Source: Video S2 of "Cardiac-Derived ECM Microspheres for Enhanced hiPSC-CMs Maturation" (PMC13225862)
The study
The authors decellularize pig heart muscle, make the matrix (dcECM) into porous microspheres, and culture cardiomyocytes differentiated from human induced pluripotent stem cells (hiPSC-CMs) on them. They compare these with cells on flat dcECM bulk hydrogel and on ordinary tissue culture plastic, asking how the substrate affects maturation.

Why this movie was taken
It is the flat (2D) dcECM bulk hydrogel condition at day 14 of culture, one of three matched calcium recordings; the others show plastic and microspheres. The cells are gene-edited to express the calcium sensor GCaMP (green, brighter when intracellular calcium rises). Single panel, one confocal field, 512 x 512 pixels, no other marker. The methods give 100 frames per second and traces covering 10 s; the file has 1000 frames but only about 500 distinct, so the true frame interval is uncertain. No clock or scale bar is printed.

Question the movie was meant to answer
How does calcium signal change over time in hiPSC-CMs on the flat hydrogel, in which cells, and with what timing and regularity?

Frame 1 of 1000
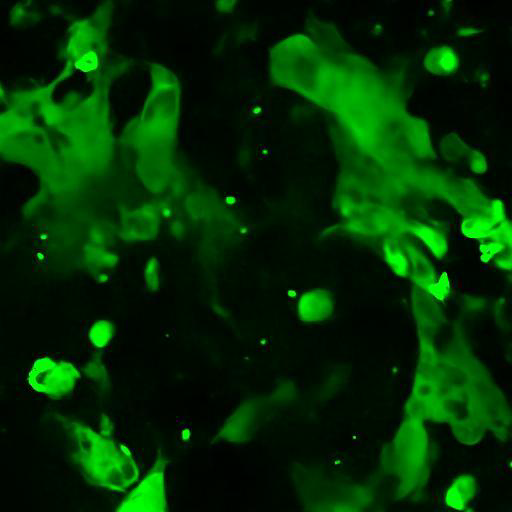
Cardiomyocytes derived from human iPS cells have settled on flat heart-matrix gel as separate islands rather than one continuous sheet. Spread, branching cells abut in groups, while wide cell-poor gaps separate the main islands. Some cells blur out of focus, probably because they sit at different depths on the soft gel.

In a working cardiomyocyte, an action potential opens L-type calcium channels, and the entering calcium triggers ryanodine receptors to release more from the sarcoplasmic reticulum. SERCA and the sodium-calcium exchanger then clear it, so each beat should appear as a GCaMP rise and slower decay. Gap junctions can carry excitation between touching cells, but not across bare gel. The recording therefore tests which cells cycle calcium, how regularly, and whether islands fire together.

In this frame the spread cells hold moderate, fairly even cytosolic signal, with darker ovals that are probably nuclei or vacuoles excluding the sensor. One frame cannot tell rest from mid-transient, since GCaMP brightness also depends on expression and cell thickness. The compact, rounded cells and small specks are brightest; they may be poorly attached or dying cells with sustained high calcium, and debris, which steady brightness through later frames would support.

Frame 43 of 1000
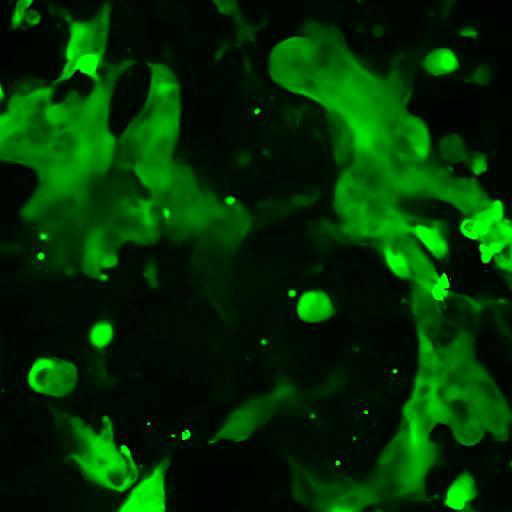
The cardiomyocytes completed one beat-like calcium transient over this interval. Through frame 15 they stayed at low, diastolic-like calcium; by frame 17 both large islands and the lower branch of the right one had flared, and by about frame 40 most of the signal had gone. Fast rise and slower fall fit L-type calcium entry, sarcoplasmic reticulum release and clearance partly by SERCA, as shown in other hiPSC cardiomyocytes (PMC3069979), although GCaMP's own kinetics slow the trace and saturation hides the true peak.

The flare also exposes thin cell processes spanning the gap between the two upper islands, so my earlier description of separate islands needs correcting. Gap junctions there could synchronise them. The spindle-shaped cell below also fires, though its connection is unclear. The large central round cell is tugged toward the islands and returns, so the network contracts and pulls on the soft gel.

The left rounded pair does not follow. It fades from frame 5 to 15, then jumps about twofold at frame 32 together with the small cell above and a faint triangular cell between them, and decays. That is a separate, coupled calcium transient, not sustained high calcium. The thin body below the left island also fires alone, near frame 23.

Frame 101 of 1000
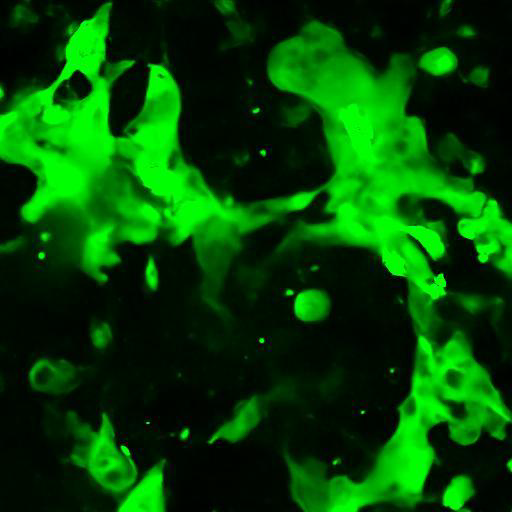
The cardiomyocyte network fired a second transient after a quiet, diastolic-like phase. The spread cells stayed at low calcium through frame 85 and rose at about 87, roughly 70 frames after the first onset; two beats cannot establish regularity. At frame 87 the lower core of the right island is already near its ceiling, while the left main body is about 60% risen and the inner arm and connecting process only a third or less. Excitation therefore appears at the right island first and reaches the left within about a frame or two, again fitting electrical coupling, probably through gap junctions.

Recovery is uneven. By frame 101 the spindle cell and the upper right lobe have fallen well below their peaks, while much of the left island remains very bright. SERCA or sodium-calcium exchange may clear calcium faster in some cells, but expression and saturation could contribute.

The left rounded pair, the small cell above and the triangular cell fire together again at frame 68, while the islands rest, about 36 frames after their last rise. They beat on their own rhythm. The thin body fires separately near 53 and 96.

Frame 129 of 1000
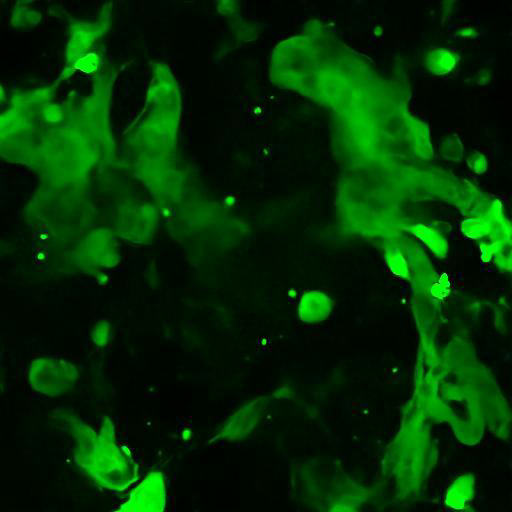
The cardiomyocytes finished clearing calcium from the second beat and returned to a diastolic-like state. The left island, which lagged at frame 101, passes half its rise at about 105, three to four frames after the upper right lobe, and sits near its resting level by about 115, so its recovery was delayed rather than sustained. SERCA and sodium-calcium exchange probably drive this fall, though the sensor's own unbinding slows it. The spindle cell has little left to lose, supporting its earlier recovery. No third transient starts by frame 129, which is still earlier than the first interval would predict.

The tissue relaxes as calcium falls: the central round cell, pulled toward the islands during the beat, is back in place by about frame 107. Fine strands and loops in the branch reshuffle from frame to frame even at rest, so they are image noise and not cell movement.

The left rounded pair, the small cell above and the triangular cell fire together at frame 104, while the islands decline, 36 frames after their last rise. A group of compact cells at the corner beyond the left island brightens at about 115, also apart from the network.

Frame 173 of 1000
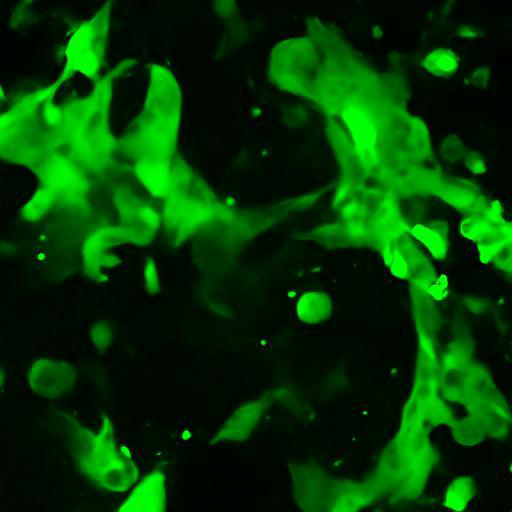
The cardiomyocyte network fired its third transient, and the rhythm so far looks fairly regular. Both islands, their connecting processes, the lower right branch and the spindle cell stay low through frame 151 and are all high by 158. The onset, near 155, comes about 69 frames after the last, against about 70 before, consistent with a probably spontaneous pacemaker drive.

The right island's lower core again leads: at frame 155 it is about 70% risen while the left main body is near 30% and the arm lower still. The spindle cell peaks near 158 and has lost most of its rise by 173, whereas the tip of the left island's inner arm still brightens until about 163, suggesting slower release or later activation. By 173 both islands are falling, but the left remains about halfway up, so its slower recovery recurs, probably reflecting slower calcium removal.

The left rounded pair, small cell above and triangular cell fire at 138, well before the network, and are dim by 158. This fourth transient, again 34 to 36 frames after the last, fits a small coupled group pacing itself. The thin body fires near 138 and 170.

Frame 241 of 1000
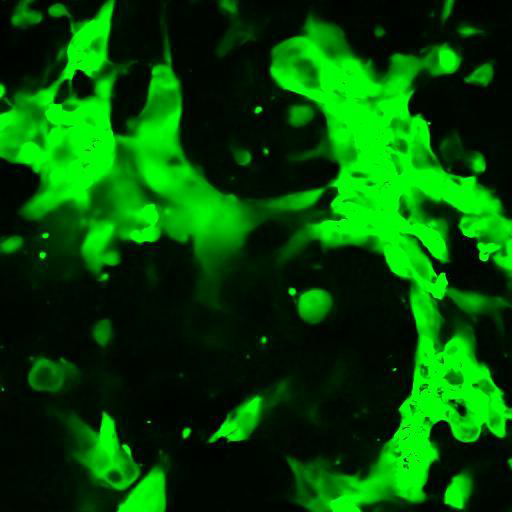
The cardiomyocyte network recovered, rested and fired its fourth transient. The left island's slow tail is over by frame 184, and both islands stay diastolic-like through 235. The right island's lower core is about 80% risen at 239, when the left main body is only about 40%; by 241 all have risen, along with the processes and the spindle cell, again fitting coupled excitation, probably followed by sarcoplasmic reticulum release.

This interval is about 83 frames, against 69 to 70 for the first two. I called the rhythm fairly regular, but this beat clearly came later, perhaps because pacemaker depolarisation slowed or a different site led. The right island looks brightest at 241 because it leads; clipping prevents comparing beat strength.

The left rounded pair, small cell above and triangular cell fire at 176 and 208 and are dim at 241. Their intervals stay between 32 and 38 frames while the network's lengthens, so the two rhythms are independent. The compact corner cells fire at about 187 and 227. Two small bodies between the islands rise and fall with the network, so they probably belong to it. The large central round cell keeps a steady brightness.

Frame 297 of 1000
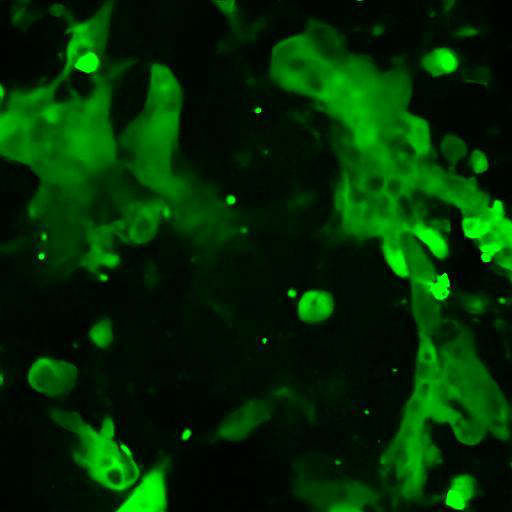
The cardiomyocyte network completed its fourth transient by about frame 265 to 270 and then stayed diastolic-like. The right island was near its ceiling at 241, and the left main body filled by about 245, but the inner arm's tip kept brightening until about 249, as the spindle cell was already fading. The arm tip has now filled late on all four beats, so excitation may reach it late, or its release may be slower. The upper right lobe passes half decay at about 254 and the left main body and arm at about 257, so the left's slower recovery, which I blamed on calcium removal, may partly reflect its later peak.

No fifth transient has begun by 297, about 58 frames after onset, which does not yet mean a missed beat.

The left rounded pair, small cell above and triangular cell fire at 244 and 280. Each rise is completed within a few frames and then decays over about 15 to 20, like a calcium transient, and the cells keep nearly the same outline throughout. Their rhythm of roughly 35 frames is an independent pacemaker, and the first of these firings falls during a network beat by chance. The thin body fires near 244 and 270.

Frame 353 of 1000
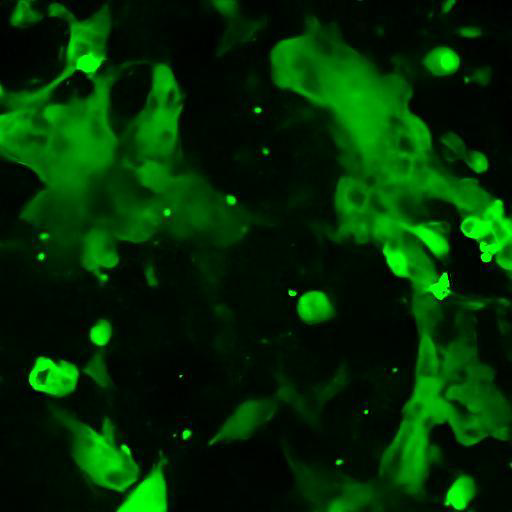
The cardiomyocyte network fired its fifth transient and cleared it. Both islands, their connecting processes, the lower right branch and the spindle cell rise between frames 311 and 313, about 74 frames after the fourth onset. Intervals have now been 70, 69, 83 and 74 frames, so the pacing varies from beat to beat without a clear trend.

Recovery order repeats: the spindle cell passes half decay near 323, while the left island is still very bright, then the left falls through half at about 330 and settles by about 340. The inner arm's tip lags again: at 313 it is about 30% risen against 75% for the left main body, and it catches up only near 320.

The left rounded pair fires at 316 and 352 with its two companions, keeping its own interval of about 36 frames. The cells that appear at the corner beyond the left island at about 303 and 339 are a further small group with a similar rhythm but different timing, and the thin body fires near 299 and 336. These groups fire at different moments, which a shared focus change could not produce. They are probably cardiomyocytes electrically isolated from the network.

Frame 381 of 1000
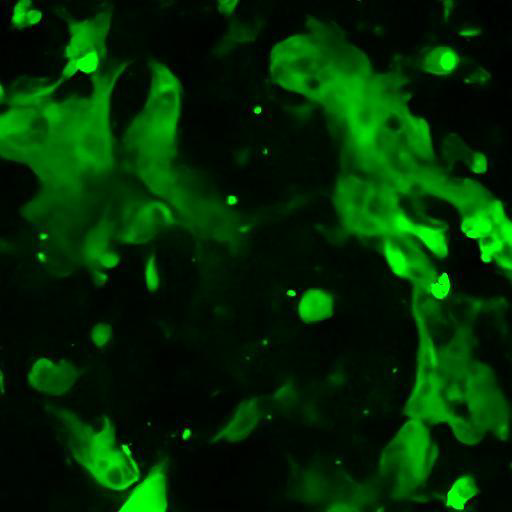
The cardiomyocyte network stayed in diastole: both islands, the lower right branch and the spindle cell hold low, resting-level calcium from 353 to 381. Frame 381 is about 69 frames after the fifth onset, within the spread of earlier intervals, so no beat has been missed. SERCA and sodium-calcium exchange are probably holding calcium low until the next pacemaker depolarisation.

The left rounded cells are clearly active while the network rests. They peak at about 355 and decay to rest by about 375; the small cell above and the faint triangular cell between them follow the same course. This is the falling phase of the transient that began at 352. The triangular cell lies between the pair and the small cell and fires with both, so it may carry the coupling that unites them. The group completes about two beats for each network beat, paced on its own.

The corner cells fire at about 373 and the thin body below the left island at about 380, each on its own schedule. Fine outlines elsewhere reshuffle between successive frames during this rest, which is image noise and not focus movement.

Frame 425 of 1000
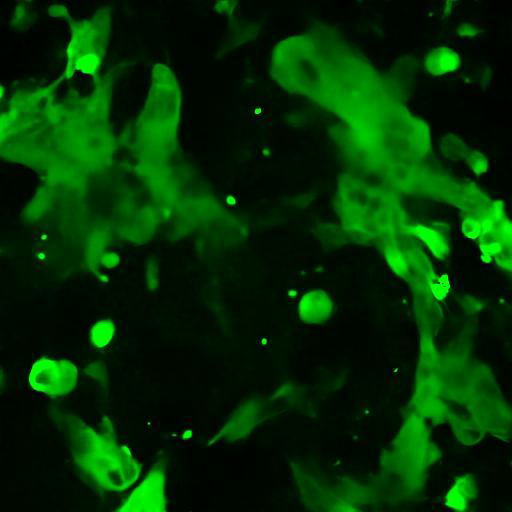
The cardiomyocyte network fired its sixth transient and recovered almost fully. The islands are still at rest at 395; by 397 the right island, the left island's main body, the lower right branch and the spindle cell have risen, about 84 frames after the fifth onset. This is as long as the interval before beat four, so short and long intervals are now mixed.

The left island's inner arm lags again: at 397 its tip is about a quarter risen and the connecting process about 40%, when the left main body is near 75%. The arm lies between the left main body and the processes, so excitation crossing from the right should reach it first. Either the left body is excited by another route, perhaps outside the imaged plane, or the arm's own release is slower. Calcium passes half decay near 410 in the right upper lobe and near 414 in the left body; both islands are close to rest by 425.

The left rounded pair and its companions fire at 386 and 419, so they are bright at 425. The thin body fires near 380 and 411, several frames ahead of them; the lead varies between beats, as two separate pacemakers would give. The corner cells fire at about 401, close to the network by chance.

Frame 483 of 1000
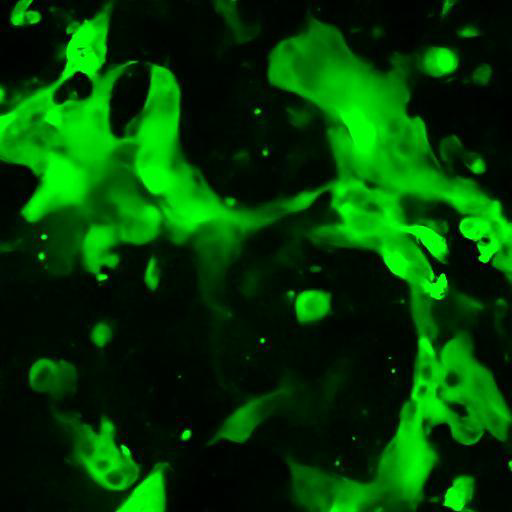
The cardiomyocyte network rested through frame 465, then fired its seventh transient, with both islands, their connecting processes, the lower right branch and the spindle cell all high by 473. The onset, near 467, comes about 70 frames after the sixth. The six intervals so far are 70, 69, 83, 74, 84 and 70 frames, so the drive is sustained but uneven; it has not slowed and then held steady.

The order of rise repeats. At 467 the right island's lower core is at about 90%, the left main body 65%, the connecting process a third and the inner arm's tip a fifth. By 473 they have evened out, so the arm's lag lasts only a few frames but is present on this beat too. By 483 the spindle cell and the right upper lobe have fallen far, while the inner arm and the left island's lower projection stay high, repeating the uneven calcium removal.

The left rounded pair, small cell above and triangular cell fire at 452, before the network, and are dim again by about 470. The thin body fires near 442 and 478, and the corner cells near 441 and 477. Three small groups therefore keep rhythms of their own beside the network.

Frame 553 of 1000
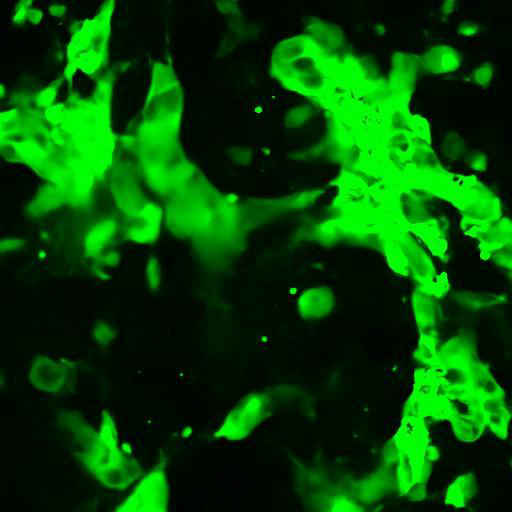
The cardiomyocyte network finished its seventh transient, rested, then fired its eighth. Both islands are near diastolic calcium by 495 and stay low through 549; by 553 both islands, the lower right branch and the spindle cell have flared. This onset is about 85 frames after the seventh, the longest interval so far, following one of the shortest.

At 553 the right island and left main body approach saturation, while the inner arm's tip and the connecting process are only about 40% risen. The lag thus appears again at the foot of the upstroke. Slower release, later excitation or another route into the left body could explain it.

The small bodies between the islands rise with the upstroke and share the network's transient. The large wedge-shaped cell at the lower left edge is nearly saturated throughout, but it too brightens slightly with the beat, so it probably belongs to the network.

The left rounded pair and its companions fire at 486 and 517, 34 and 31 frames after their previous firings, and are at rest when the network fires. The thin body fires near 508 and 548, and the corner cells near 513 and 545.

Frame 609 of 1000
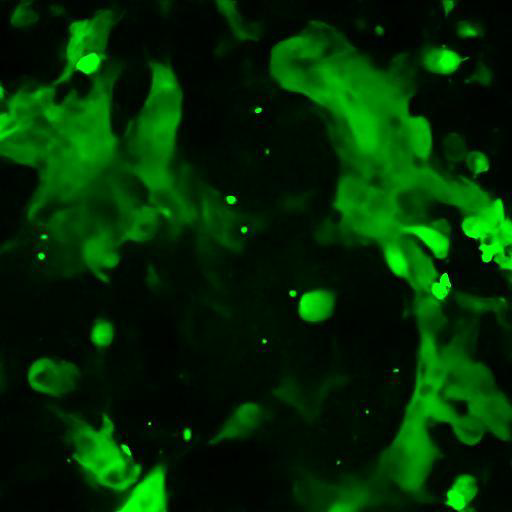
The cardiomyocyte network completed its eighth transient and returned to diastole. The left island's inner arm, the connecting process and the fan-shaped cells at the foot of the lower right branch reach their peak only by about frame 560, when the spindle cell is already fading. The arm's lag is therefore late filling rather than weak sensor signal, though late excitation and slow release remain indistinguishable.

The right upper lobe passes half decay at about 566 and the left main body and arm at about 570, the same three- to four-frame delay as on earlier beats, so the left island's slower recovery is a stable property. Both rest from about 581. No ninth beat has started by 609, about 57 frames after onset, so none is overdue.

The elongated bright cells on the right island's lower edge also pulse with the network from a raised baseline, probably because they contain more sensor or are thicker; the outermost compact clump changes little.

The left rounded pair and its companions fire at 556 and 592, the first overlapping this network beat by chance. The thin body fires near 548 and 582, and the corner cells near 579.

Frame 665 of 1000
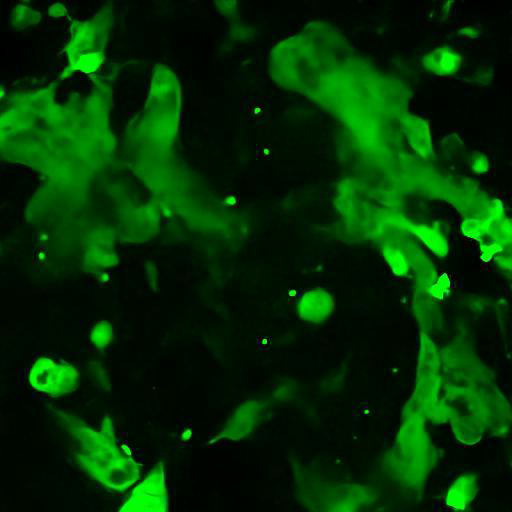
The cardiomyocyte network fired its ninth transient and cleared it. Both islands, the lower right branch and the spindle cell stay diastolic-like through frame 633 and are high by 637, with onset near 634, about 82 frames after the eighth. Two long intervals have now come in succession, so short and long ones do not strictly alternate.

The left island fills unevenly again: its main body is near saturation at 637, while the inner arm's tip is only half risen and the lower projections keep brightening until about 645. A thin bridge joins main body and arm, offering a local route for coupling. The right upper lobe passes half decay at about 649 and the left main body at about 652, and both islands are near rest by 660 to 665.

The left rounded pair and its companions fire at 630, about four frames before the network, and again at 664. Across the movie they recur about every 35 frames and their phase slides against the network, so this near-coincidence is chance. With sharp upstrokes, slower decays and nearly unchanged outlines, they are an electrically separate group with its own calcium rhythm. The thin body fires near 613 and 648.

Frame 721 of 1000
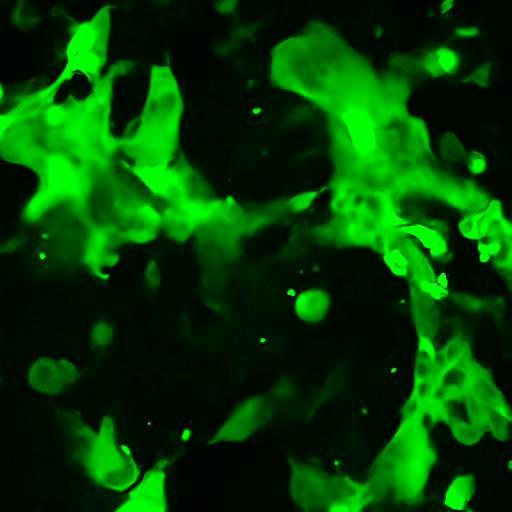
The cardiomyocyte network rested, then fired its tenth transient and began clearing it. Both islands and the lower right branch stay diastolic-like through frame 703. At 705 the right island's lower core is already about 70% risen while the left main body is near 30% and the inner arm near 10 to 25%, so the right side leads this beat visibly. By 712 all of them, their connecting processes and the spindle cell are high. This onset is about 71 frames after the ninth, a return to a short interval.

The inner arm's tip is still at about half its rise at 707, when the left main body is at 90%, and it has caught up by 712. By 721 the right upper lobe and spindle cell have fallen far and the left main body has begun to fall, while the right island's core and the arm's base remain high, probably from uneven calcium removal or local thickness.

The left rounded pair and its companions, lit by their firing at 664, fade by about 680, fire again at 694 and dim during the network beat. The thin body fires near 678 and 705, and the corner cells near 689, so the order among these groups keeps changing, as independent pacemakers would give.

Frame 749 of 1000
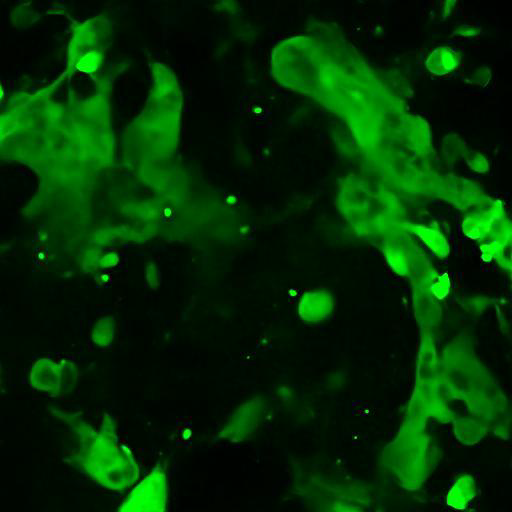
The cardiomyocyte network cleared calcium from its tenth transient and returned to diastole. The left main body and the arm pass half decay at about 723, then fall more gradually to about 735. The right island's core is the last, passing half at about 726, so its brightness at 721 was delayed recovery as well as thickness; its saturation exaggerates the delay. SERCA and sodium-calcium exchange probably drive the fall, with sensor unbinding adding to the tail. At 749, about 44 frames after onset, no eleventh beat is due.

One compact cell near the top of the left island stays close to saturation while its neighbours relax. It probably contains more sensor or holds high resting calcium, and clipping hides most of any beat.

The left rounded pair, the small cell above and the triangular cell fire at 728, during network recovery and 34 frames after their last rise, and are dim by about 747. Their outlines hold while their brightness doubles and decays, which is a calcium transient of a separate group. The thin body follows on its own at about 735, and the corner cells fired near 723.

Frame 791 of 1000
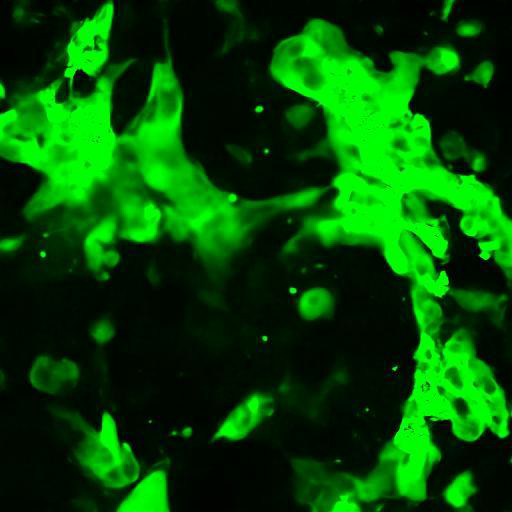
The cardiomyocyte network rested through frame 787, then fired its eleventh transient, with both islands, the lower right branch and the spindle cell all high by 791. This onset, near 790, is about 84 frames after the tenth. The ten intervals now run 70, 69, 83, 74, 84, 70, 86, 82, 71 and 84 frames, falling into a short and a long set around a mean of about 77, so pacing, probably spontaneous, is sustained but not even.

At 789 the right island's lower core is more than half risen while the left main body is near 15%; by 791 both are near their ceiling, but the inner arm's tip and connecting process are only about 40 and 65% risen. This repeats the arm's lag, though its peak is not yet shown. The small bodies between the islands rise with the network, and the central round cell keeps its brightness.

The left rounded pair and its companions fire at 762, 34 frames after their last rise, and are dim before the network fires. The thin body fires near 768 and the corner cells near 763. Each keeps its own rhythm of roughly 34 to 36 frames, about twice as fast as the network.

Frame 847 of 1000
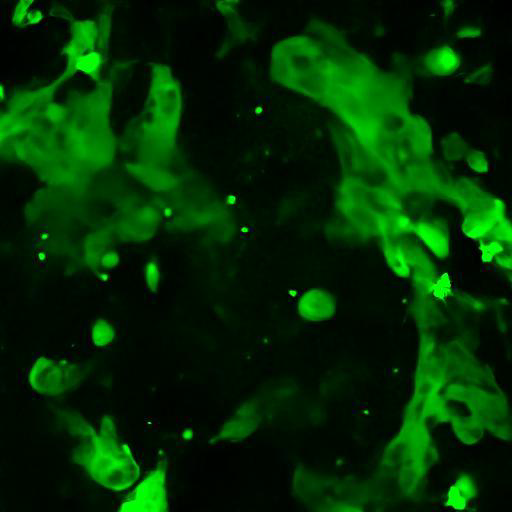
The cardiomyocyte network completed its eleventh transient and returned to diastole. The left island's inner arm and the connecting processes reach their peak only by about frame 797 to 800, when the spindle cell is already fading, so the arm's lag was again late filling, from either delayed excitation or slower release. The right upper lobe passes half decay near 804 and the left main body near 807; both islands are near rest at 819, probably through SERCA and sodium-calcium exchange. At 847, about 57 frames after onset, no twelfth beat is overdue. The compact cell near the top of the left island stays bright throughout diastole, as after the tenth beat.

The left rounded pair and its companions fire at 796 and 832, keeping their roughly 35-frame rhythm, and the pair is almost back at rest by 847. The first firing overlaps the network's transient while the second falls in its diastole, showing again that the two are not linked. The thin body fires at about 801 and 840, and the corner cells at about 801 and 845. Small changes in the rounded cells' rims and in the dark ovals of the arm come and go between successive frames and are image noise.

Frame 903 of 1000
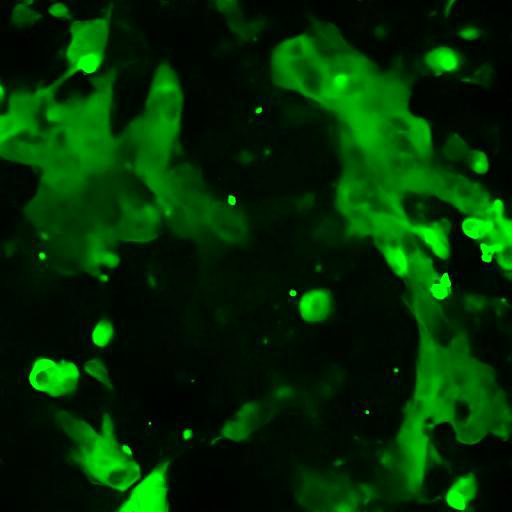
The cardiomyocyte network fired its twelfth transient and cleared it. Both islands, their connecting processes, the lower right branch and the spindle cell stay diastolic-like at frame 856 and are high by 866, with onset near 862, about 72 frames after the eleventh: a short interval after a long one. The right island's lower core leads once more, being half risen at 861 while the left main body is still at rest, so release spreads across the islands within about two frames.

The left inner arm's tip is still only half risen at 863 and brightens further as the spindle cell and right upper lobe begin to fade, repeating its late filling. The right upper lobe passes half decay near 876 and the left main body near 880, and both islands are near rest by 890 to 903, probably through SERCA and sodium-calcium exchange.

The left rounded pair and its companions fire at 868 and 902, 34 frames apart, so their own calcium rhythm holds through the network beat. The thin body fires near 872 and the corner cells near 877. Looped strands in the lower right branch come and go between successive frames, so they do not report tissue movement.

